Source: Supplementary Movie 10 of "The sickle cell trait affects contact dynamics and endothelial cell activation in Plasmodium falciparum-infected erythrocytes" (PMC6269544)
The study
The authors pass infected human red cells, with normal haemoglobin (HbAA) or sickle cell trait (HbAS), over a confluent layer of human dermal microvascular endothelial cells in a flow chamber, and compare how they move at two parasite stages, trophozoite and schizont.

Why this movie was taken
It is an example of an HbAA red cell at the schizont stage (36 ± 6 h after invasion). SYBR Green labels DNA in the infected cells; the endothelial layer is not labelled. The focal plane lies on top of the endothelium, so brightness is used as a measure of the parasite's vertical position. Single fluorescence panel in greyscale, 40× objective, wall shear stress 0.03 Pa. The methods give 0.033 s between recorded frames; no clock is printed. Scale bar 20 µm. Several bright spots are in view; the text does not say which one was tracked, nor the flow direction.

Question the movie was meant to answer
How does an infected cell at this stage move over the endothelium under flow, and how do its speed and brightness behave over time?

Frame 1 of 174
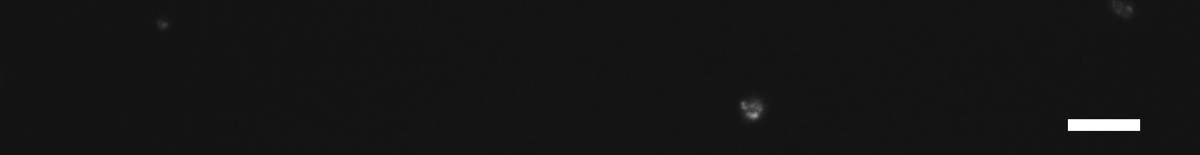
A schizont-stage red cell is a mature red cell, with no nucleus of its own, carrying a parasite that has copied its genome through several rounds of nuclear division, so SYBR Green reports parasite DNA rather than the host. The central cell fits this: its DNA lies in several clumps around a dimmer middle, spread across about 6 µm, much of a red cell's width. The dim centre could hold the food vacuole with its haemozoin, though the stain cannot show that.

From other work, the parasite exports PfEMP1 to knobs on the host membrane, where it binds endothelial receptors such as CD36 and ICAM-1. These bonds form and break under shear, so a cell may roll, flip or arrest, and cytoadhesion keeps it out of the spleen. By the schizont stage the host cell is usually rounder and stiffer, which should favour steadier rolling than in a flatter trophozoite-stage cell. The movie tests this: a DNA mass carried round by a rotating cell should rise and fall, changing brightness, as speed varies.

For now, the central cell's sharp, unevenly bright clumps place its DNA near the endothelial surface. Two fainter infected cells probably hold theirs farther from focus, or contain less. One frame cannot show whether any cell is bound or moving.

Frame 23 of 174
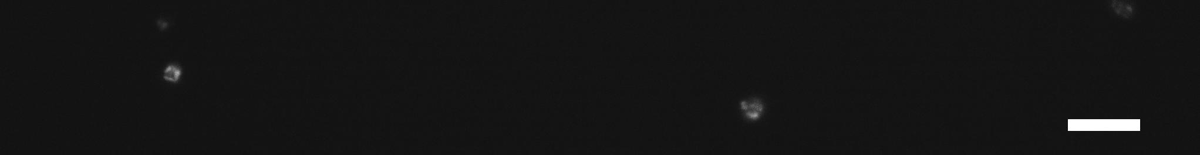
An infected red cell has entered and is carried over the endothelium, turning as it goes and marking the flow direction. It covers about 42 µm between frames 5 and 23, averaging 71 µm/s, but not evenly: it reaches nearly 80 µm/s around frames 9–12, then slows to about 60 µm/s by frame 23. Its parasite DNA is softer and roughly 10% dimmer in total while it is fastest, then sharpens and brightens as it slows. With focus on the endothelium, the cell probably enters slightly higher, in faster fluid, and settles nearer the layer; uneven illumination near the edge of view could add to the brightening.

The DNA appears first as a compact bar, then as an oppositely tilted pair of clumps around frame 15, and finally as a ring around a dim centre. Nuclei cannot rearrange in 0.6 s, so the cell must be presenting different faces, probably through no more than about one turn. Pure rolling at a radius of 3–4 µm would need about two turns over this distance, so the cell slips, and adhesion may be brief or absent.

The other three cells stay put under the same flow, which suggests firm arrest, probably through PfEMP1 bonds. The two faint ones are therefore not drifting above the layer; their DNA may sit high within bound cells or be scarcer.

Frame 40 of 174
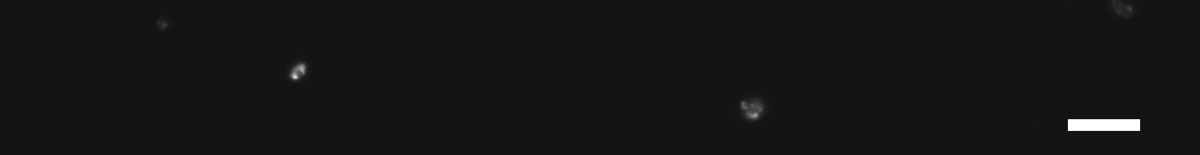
The moving infected cell keeps rotating as it is swept over the endothelium, with no stop, covering about 35 µm in 0.56 s (roughly 62 µm/s, slightly faster toward the end). Its parasite DNA behaves like one rigid, flattened cluster: open ring, paired clumps, a compact bar around frames 29–31, ring again around frames 34–37, then a second compact view tilted the opposite way at frames 40–41.

Mirrored bars are what an obliquely mounted cluster would show on its two sides. The bar of frames 29–31 has the tilt of the one near frame 7, 23–24 frames earlier, and the oppositely tilted bar of frame 15 returns about 25 frames later. A full turn therefore takes about 0.8 s and some 50 µm, against 19–25 µm for rolling without slip. The cell is then probably rotating with slip, as shear alone would drive a cell beside a wall, with PfEMP1 bonds few or short-lived.

Its brightest point peaks when the DNA is compact, while the summed signal changes much less, so overlap of nuclei in projection, as well as height, probably shapes the signal. The other three cells remain arrested.

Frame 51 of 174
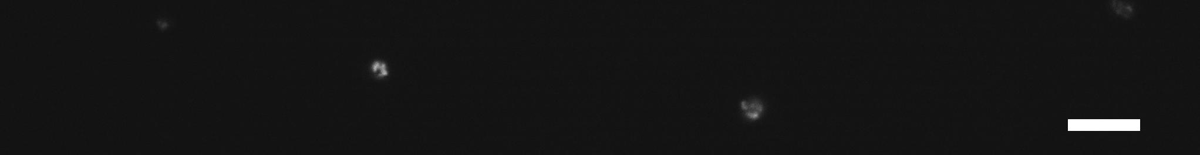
The moving cell rolls on through another open view while translating steadily, covering about 23 µm in 0.36 s (63 µm/s) without a pause. Its tilted, compact DNA cluster opens around a dim centre by frames 44–47, then breaks into loose clumps and begins to narrow along the opposite diagonal by frame 51. A rigid, oblique cluster would alternate tilts this way, consistent with roughly 0.8 s per turn.

For a 3–4 µm radius, the rotating surface then moves at only about 25–30 µm/s, less than half the cell's forward speed. If the medium is water-like, 0.03 Pa gives a shear rate of 30–40 per second, and inert spheres carried freely near a chamber wall also turn more slowly than rolling without slip would require (PMC4968475). The cell therefore probably rolls with slip, driven by fluid, with little restraint from PfEMP1 bonds.

The brightest DNA dims as the cluster opens face-on, again tying peak brightness to orientation as well as height. The other three cells remain arrested.

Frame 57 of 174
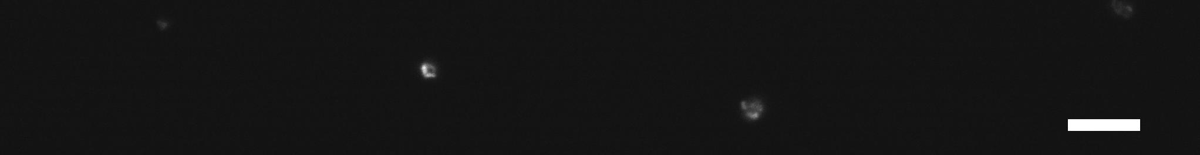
The moving infected cell keeps turning forward as it travels, showing its parasite DNA edge-on and then from the other side. The loose clumps of frame 51 narrow to a bar by frames 54–55 and reopen by frame 57 as a ring around a dim centre. Before the bar, the ring's fainter edge appears to trail. Afterward its upstream side is clearly brighter and its downstream side dimmer. If brightness marks nearness to the endothelium, DNA near the wall swings backward while the far side swings forward, the sense expected for rolling under shear.

Progress stays even, about 13 µm in 0.2 s (67 µm/s), with no hesitation at any orientation, so no sustained PfEMP1 tether is evident. This also suits a rounded, stiff host cell.

The same bar appeared near frames 7 and 30, so a full turn still takes about 0.8 s, with steady slip. The other three cells remain arrested.

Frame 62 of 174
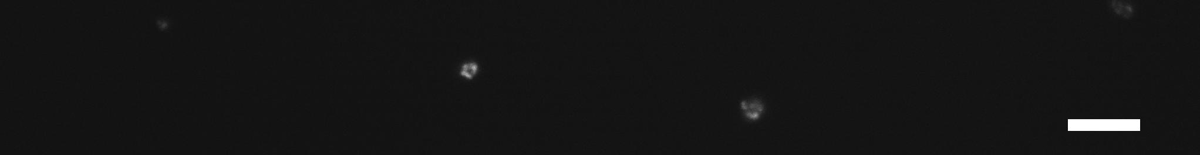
The schizont-infected cell keeps rolling forward, turning the parasite's ring of DNA through a nearly face-on view without slowing. The upstream nuclei start brightest and fade, while the downstream side brightens until the ring is almost even around frames 59–60. By frame 62 the downstream side is at least as bright, and the ring begins to skew along a diagonal. With focus at the endothelial surface, this suggests that the rear DNA is rising and the front DNA descending, which strengthens the forward-rolling reading. The dim centre persists, consistent with nuclei arranged around a food vacuole.

The open views around frames 34–37, 44–47 and 59–60 fit about 0.8 s per turn. Their uneven spacing could reflect a non-flat DNA cluster or unsteady spin.

The cell advances about 11 µm in 0.17 s (roughly 68 µm/s), even from frame to frame, so slip still dominates and no lasting PfEMP1 tether is evident. The other three cells remain arrested.

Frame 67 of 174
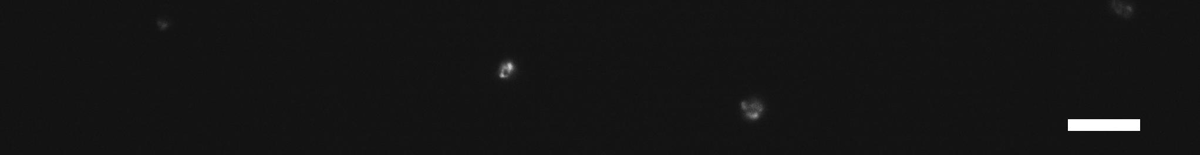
The schizont-infected cell rolls on from its face-on view toward a side view, still without being held back. Its DNA ring narrows along the flow by about frame 65 into a tilted oval with bright clumps at both ends. By frames 66–67 the downstream side is clearly brighter and the upstream edge is a faint rim. With focus on the endothelium, this fits front nuclei being carried down and rear nuclei lifted away, as forward rolling predicts.

The last edge-on view was near frame 54, so a narrow view about 0.4 s later agrees with roughly 0.8 s per turn. This time the oval does not collapse into a bar, and a small dim gap stays visible. The nuclei therefore probably form a thicker, uneven shell around the food vacuole, and my "flattened cluster" was too simple.

The cell covers about 10 µm in 0.17 s (62 µm/s), in nearly equal steps while its brightness pattern shifts, so orientation does not detectably alter its speed. The other three cells remain arrested.

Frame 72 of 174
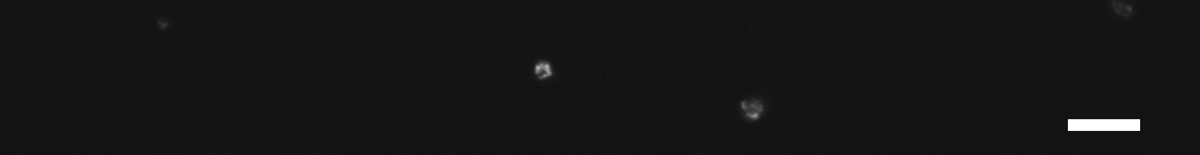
The schizont-infected cell rolls out of its side view and presents an open face again, still carried forward without restraint. Its tilted oval of parasite DNA widens along the flow over frames 68–70 into a broad ring around a dim centre. The bright downstream clump fades while the upstream side gains brightness, leaving the ring nearly even by frames 71–72. With focus on the endothelium, this fits DNA near the wall being carried rearward beneath the cell, again the forward-rolling sense.

This open view comes about 0.4 s after the one at frames 59–60, so it is probably the opposite face, half a turn later. That supports roughly 0.8 s per turn, or about 50 µm of travel, twice what rolling without slip would give.

The cell advances about 10 µm in 0.17 s (62 µm/s) in nearly equal steps, so no PfEMP1 bond holds it long enough to show. Peak brightness falls as the nuclei spread out, while speed stays steady. The other three cells remain arrested.

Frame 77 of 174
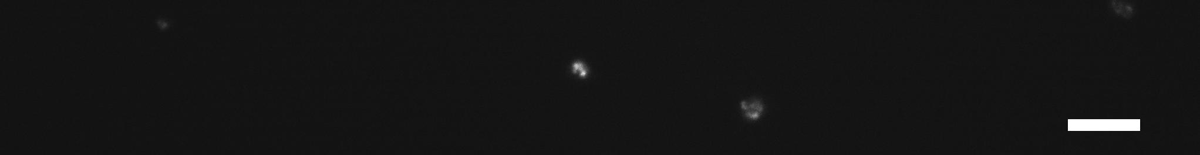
The schizont-infected cell rolls from its open face back toward a narrow side view, and the flow still carries it without any visible hold. The ring of parasite DNA first loses one flank, becoming an arch by frames 74–75. Its two limbs then draw together along the flow into a compact diagonal cluster by frame 77. The upstream nuclei dim while a downstream clump becomes the brightest point. With focus on the endothelium, this again fits DNA descending at the front and rising at the rear. The missing flank probably tilted out of focus or behind other nuclei, since DNA cannot be lost and regained this fast.

Narrow views near frames 54, 65–67 and now 77 are about 0.4 s apart, so the spin looks regular at roughly 0.8 s per turn.

The cell covers about 10 µm in 0.17 s (60 µm/s) in nearly equal steps, even as its peak brightness rises. Orientation thus changes the signal but not detectably the speed, as expected for a rounded, stiff host cell. The other three cells remain arrested.

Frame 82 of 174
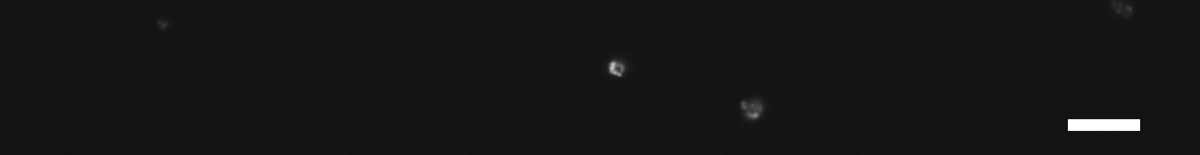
The schizont-infected cell completes another turn and repeats a sequence seen one revolution earlier, still carried by flow without being held. Its parasite DNA closes to its narrowest, a diagonal bar of two bright clumps, at frames 78–79, then opens through an L-shape into a ring around a dim centre by frame 82. The upstream limb is brightest as the ring opens, and the downstream limb appears faint before sharpening. With focus on the endothelium, this fits DNA coming over the top and descending at the front, the forward-rolling sense.

Frames 54–57 showed the same bar followed by a ring brighter upstream, 25 frames earlier. That gives the best period so far, about 0.82 s, and suggests the nuclei turn as a fixed body within the cell. My earlier narrow view at frame 77 was slightly too early.

The cell advances about 2 µm per frame (61 µm/s), so a turn spans some 50 µm. Brightness peaks in the narrow view and then falls without a matching speed change, so there is still no sign of PfEMP1 restraint. The other three cells remain arrested.

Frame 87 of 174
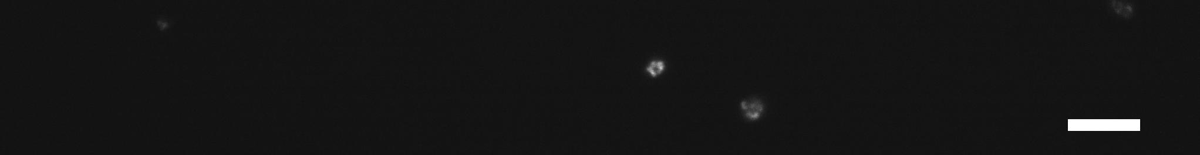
The schizont-infected cell rolls again through the open, face-on view it showed one turn earlier, with the flow still carrying it freely. The upstream nuclei start brightest and fade, while the downstream limb sharpens until the ring is nearly even around frames 84–85. By frame 87 a downstream clump is the brightest point and the ring has begun to skew. With focus on the endothelium, this again fits front DNA descending and rear DNA lifting.

Frames 57–62 showed the same sequence 25 frames earlier, so the 0.82 s period now rests on a run of matching views rather than one. The repeat also suggests a nearly stable spin axis lying across the flow, as expected for a stiff, rounded cell rather than one that wobbles or flips.

At the most open view, roughly five clumps surround the dim centre. They are probably separate nuclei or small groups, and more may lie out of focus.

The cell advances about 11 µm in 0.17 s (68 µm/s), against about 60 µm/s just before; it also reached about 70 µm/s at this phase one turn earlier. A small turn-locked rise in speed is therefore possible, though DNA brightening from rear to front would also carry the apparent centre forward. No PfEMP1 hold is evident. The other three remain arrested.

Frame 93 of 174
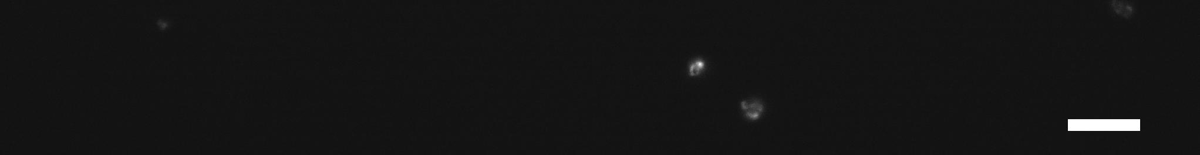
The schizont-infected cell rolls from its open face into a side view for the second time in the same way, still swept along without being held. Its parasite DNA ring narrows along the flow, with bright clumps at both ends at frame 90. The upstream clump then fades while the downstream one becomes the peak by frames 91–93. Focus at the endothelium makes this front DNA descending and rear DNA lifting.

Frames 62–68 ran through the same stages 25 frames earlier, including the dim gap that stays open. The side view half a turn away (frames 54 and 78–79) closes to a bar instead. Since this difference recurs, it probably reflects a fixed, lopsided shell of nuclei, with different members in focus on each side, rather than wobble.

The cell covers about 11.5 µm in 0.2 s (58 µm/s), the low end of its range but in nearly equal steps, so I see no PfEMP1 capture. It is nearing the brighter arrested cell on a path about 11 µm to one side; the other three remain arrested.

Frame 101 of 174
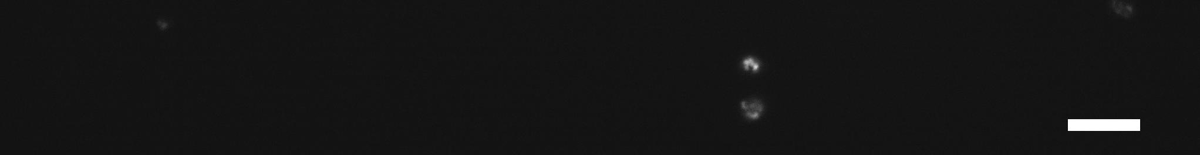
The schizont-infected cell rolls through its open face and draws level with the brighter arrested cell without being captured or stopped. Its ring of parasite DNA widens along the flow to frames 96–97, with the upstream side gaining brightness. It then becomes an arch, and a downstream clump is brightest by frame 101, again fitting forward rolling.

Frames 68–76 showed the same stages 25 frames earlier, including the arch, so the 0.82 s period holds. The recurring open flank faces sideways, near the end of the spin axis, where rolling changes height little. It is therefore probably a real gap or sparse patch in the shell of nuclei, rather than DNA tilting out of focus as I suggested at frame 77.

The cell covers about 15 µm in 0.27 s (56 µm/s), slightly slower than before but in nearly equal steps. The flow around its neighbour, uneven endothelium or brief PfEMP1 contacts could each cause that. The centres are about 12 µm apart, so the two cells probably do not touch, and the neighbour's unchanged DNA pattern shows that it stays firmly arrested.

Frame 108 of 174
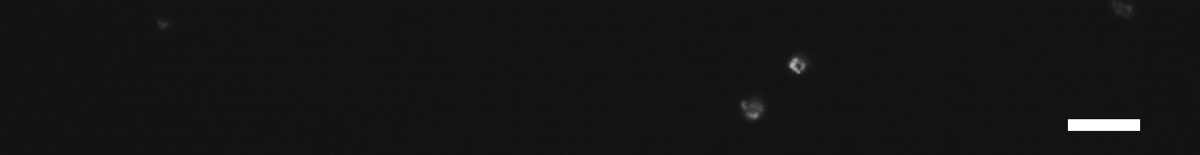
The schizont-infected cell rolls past the brighter arrested cell and begins another identical turn, with no capture. Its parasite DNA closes from an arch to a diagonal two-clump bar around frames 103–105. It then opens through an L-shape into a ring around a dim centre by frames 106–108, brightest upstream while the downstream limb sharpens, as forward rolling predicts.

The bar also appeared near frames 54 and 78–79, so a third pass keeps the 0.82 s period. The opening in the arch is filled here, with a bright clump on the same flank, so I was wrong to place a gap at the end of the spin axis; it probably belongs to one face of the nuclear shell.

The cell covers about 13 µm in 0.23 s (56 µm/s). Because this slightly lower speed persists with the neighbour some 18 µm away, uneven endothelium or brief PfEMP1 contacts seem likelier causes than that cell's wake. A turn still spans nearly 50 µm, so slip dominates. The other three remain arrested.

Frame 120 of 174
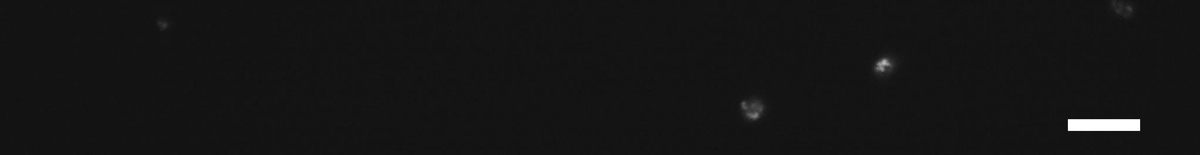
The schizont-infected cell keeps rolling forward without being held while its nuclei briefly leave focus. Its DNA ring fades upstream and brightens downstream by frame 112, as forward rolling predicts. From frame 111 to about frame 117 the nuclei blur into a haze, losing about half their sharpness and, at the lowest point, about a third of their summed signal, and by frames 119–120 they sharpen into compact clumps. One turn earlier (frames 89–95) the nuclei kept a clear central gap. The haze is nevertheless drawn out along the same diagonal, on schedule for that side view, so the spin probably continues through it.

Since nuclei cannot rearrange this fast, the cell has probably changed height, and perhaps its spin axis has tilted. It may have crossed a rise or dip in the endothelium, or lifted slightly; blur alone cannot separate these. The arrested cells stay equally sharp, so a global focus shift is unlikely.

The cell covers about 24 µm in 0.4 s (61 µm/s), rising from roughly 55 to 61 µm/s without a pause. The milder softening at frames 9–13 came with a speed near 80 µm/s, whereas this one brings no such surge, which favours uneven endothelium over a large lift into faster fluid. The other three cells remain arrested.

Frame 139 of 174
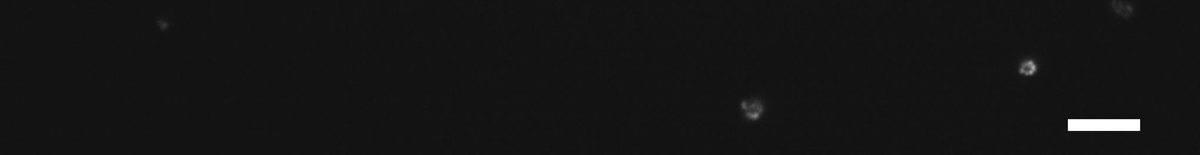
The schizont-infected cell returns to a clear forward roll, so the haze around frames 111–117 was brief and the flow still carries it without a visible hold. Its nuclei spread from compact clumps into an arch by frames 123–126, then close around frames 130–131 into a bright upstream clump with a fainter diagonal limb. They reopen from frame 133, brighter upstream at first, and form a sharp, nearly even ring around a dim centre by frames 137–139.

This narrow view comes 26–27 frames after the last, so the turn has lengthened slightly, to about 0.87 s, while still spanning some 53 µm. The bar's two ends are now unequal, and the views match earlier turns less closely. The likeness has slipped a little with each turn, so the spin axis or the shell of nuclei is probably drifting slowly rather than being knocked aside by the haze. Frame 139 stays sharp where a turn-locked haze should be starting to recur, which favours a local height change, probably over uneven endothelium.

The cell covers about 40 µm in 0.63 s (64 µm/s), rising from roughly 61 to 67 µm/s. This modest rise does not follow the brightness peak, and slip still dominates. The other three cells remain arrested.

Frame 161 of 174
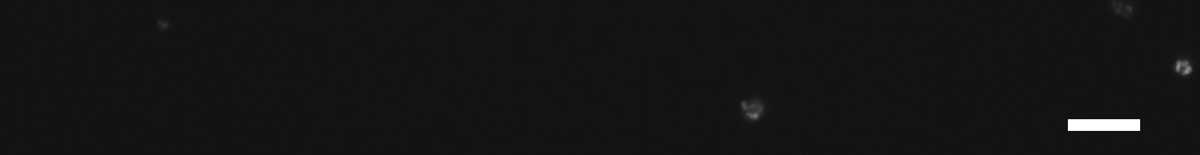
The schizont-infected cell completes most of another forward roll and nears the edge of view without being captured. Its even ring of parasite DNA narrows by frame 143 into a tilted oval, brightest downstream, then opens into an arch at frame 150. It closes to an oppositely tilted two-clump bar by frame 157 and reopens, brighter upstream, by frame 161, again the forward-rolling sense.

The haze of frames 111–117 did not return one turn later, at frames 137–144. That supports a local height change, probably over uneven endothelium, rather than a property of the nuclear shell. The bar comes 26–27 frames after its last appearance near frame 130, so the slightly slower turn of about 0.87 s has persisted, against 0.8 s early on. Travel per turn is still about 54 µm, so spin and forward motion have slowed together, as expected if the same shear drives both.

The cell covers about 43 µm in 0.73 s (59 µm/s) without a pause. Brightness peaks in both narrow views without a matching speed change, so fluid-driven rolling with slip, with no lasting PfEMP1 tether, still fits best. The other three cells remain arrested.

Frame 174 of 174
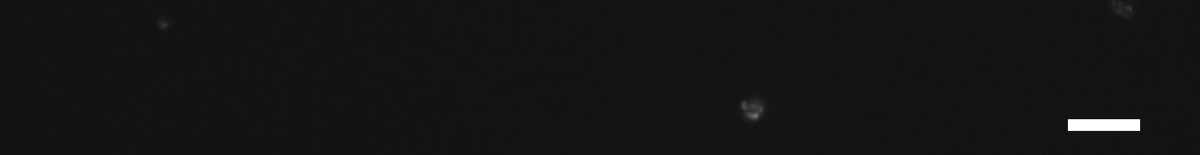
The schizont-infected cell rolls out of view still uncaptured, its parasite DNA an open ring around a dim centre at frames 161–163 and only a trace by frame 165. Its cut-off outline is too incomplete for a reliable final speed, but no stop is visible.

Overall, the cell crossed about 330 µm in 5.3 s, averaging some 63 µm/s. The same narrow bar near frames 7, 30, 54, 79, 104, 130 and 157 marks six turns, averaging 0.82 s and 52 µm each, with the turn lengthening from about 0.78 to 0.87 s. Peak brightness therefore cycles with rotation while speed stays nearly steady, as expected for a rounded, stiff host cell. Travel per turn is about twice that of rolling without slip. Schizont-stage cells rolling on CD36-expressing cells at higher shear stress moved only about 13–19 µm per minute (PMC7066226), so flow probably drives this cell; brief PfEMP1 contacts remain possible but unproven.

The three arrested cells hold position and DNA pattern to the end, dimming gradually, probably through bleaching. Under the same flow, infected cells thus either roll or stay bound, probably reflecting differences in adhesive contact that this stain cannot show.

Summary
A schizont-stage red cell carries many parasite nuclei inside a host cell that, from other work, is rounder and stiffer than before infection, with the parasite filling much of it (PMC7066226). SYBR Green marks the parasite DNA, so the nuclei act as a built-in rotation marker. PfEMP1 on surface knobs can bind endothelial receptors, while shear pushes the cell forward and turns it.

One infected cell enters at about 0.1 s, crosses some 330 µm and leaves at about 5.4 s (frame 165), averaging 63 µm/s without a visible stop. It is fastest, near 80 µm/s, at 0.3–0.4 s, when its DNA is slightly blurred and dim, then settles to 55–70 µm/s. Its DNA alternates between a ring around a dim centre, probably the food vacuole, and a narrow side view. The same bar recurs near 0.2, 1.0, 1.8, 2.6, 3.4, 4.3 and 5.1 s: six turns, lengthening from about 0.78 to 0.87 s. The cell passes an arrested neighbour at 3.3 s without capture. A brief haze at 3.6–3.9 s interrupts the sharp views, which then return. Three other infected cells stay arrested throughout.

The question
This schizont-stage cell moves by smooth, continuous forward rolling at nearly steady speed. Its peak brightness rises and falls about 1.5-fold, usually twice per turn, highest in narrow views and lower as the ring opens. Its summed signal varies far less, within about 10% of its middle level over frames 54–108, which show the cycle best. Most of the brightness cycle is therefore probably orientation and overlap of nuclei rather than the whole parasite rising and falling. Speed and brightness show no clear link after the first 0.6 s, apart from a possible 10% rise in speed once per turn. During entry the cell is faster while dimmer, as if slightly higher.

In the paper's companion HbAA trophozoite example, measured the same way, mean speed is similar (66 µm/s), but peak brightness swings about tenfold and the cell moves faster when dim. That fits flipping of a flatter cell with an off-centre parasite. The contrast suggests a stage effect, though each stage is represented here by one tracked cell. Brightness remains an imperfect measure of height, and the rolling sense rests on focus lying at the endothelium.

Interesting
1. The cell travels about 52 µm per turn, against 19–25 µm for rolling without slip at a radius of 3–4 µm, and this distance stays nearly constant as spin and speed slow slightly together. Inert spheres carried freely near a wall also slip (PMC4968475), and schizonts rolling on CD36 are far slower (PMC7066226), so flow rather than bonds probably drives it. I am fairly confident in the period, less so in the slip, because the cell outline was not seen. A membrane label, faster imaging and receptor blockade would test this.

2. Three infected cells stay arrested while one rolls past under the same flow. Differences in PfEMP1 display, local receptors or contact time could explain this. The contrast in behaviour is certain, but its cause is unknown. Staining PfEMP1 and CD36 or ICAM-1, then blocking each receptor, could separate these causes.

3. The nuclei blur at frames 111–117 while the roll continues, recover, and do not blur one turn later. Uneven endothelium may have changed the cell's height, though a brief lift or tilt is possible; confidence is low, from one event. Separately, the nuclear views match less well from turn to turn, so the spin axis or the shell of nuclei probably drifts slowly. Labelling the endothelial surface and tracking several cells over the same spot would test the first; three-dimensional imaging would test the second.

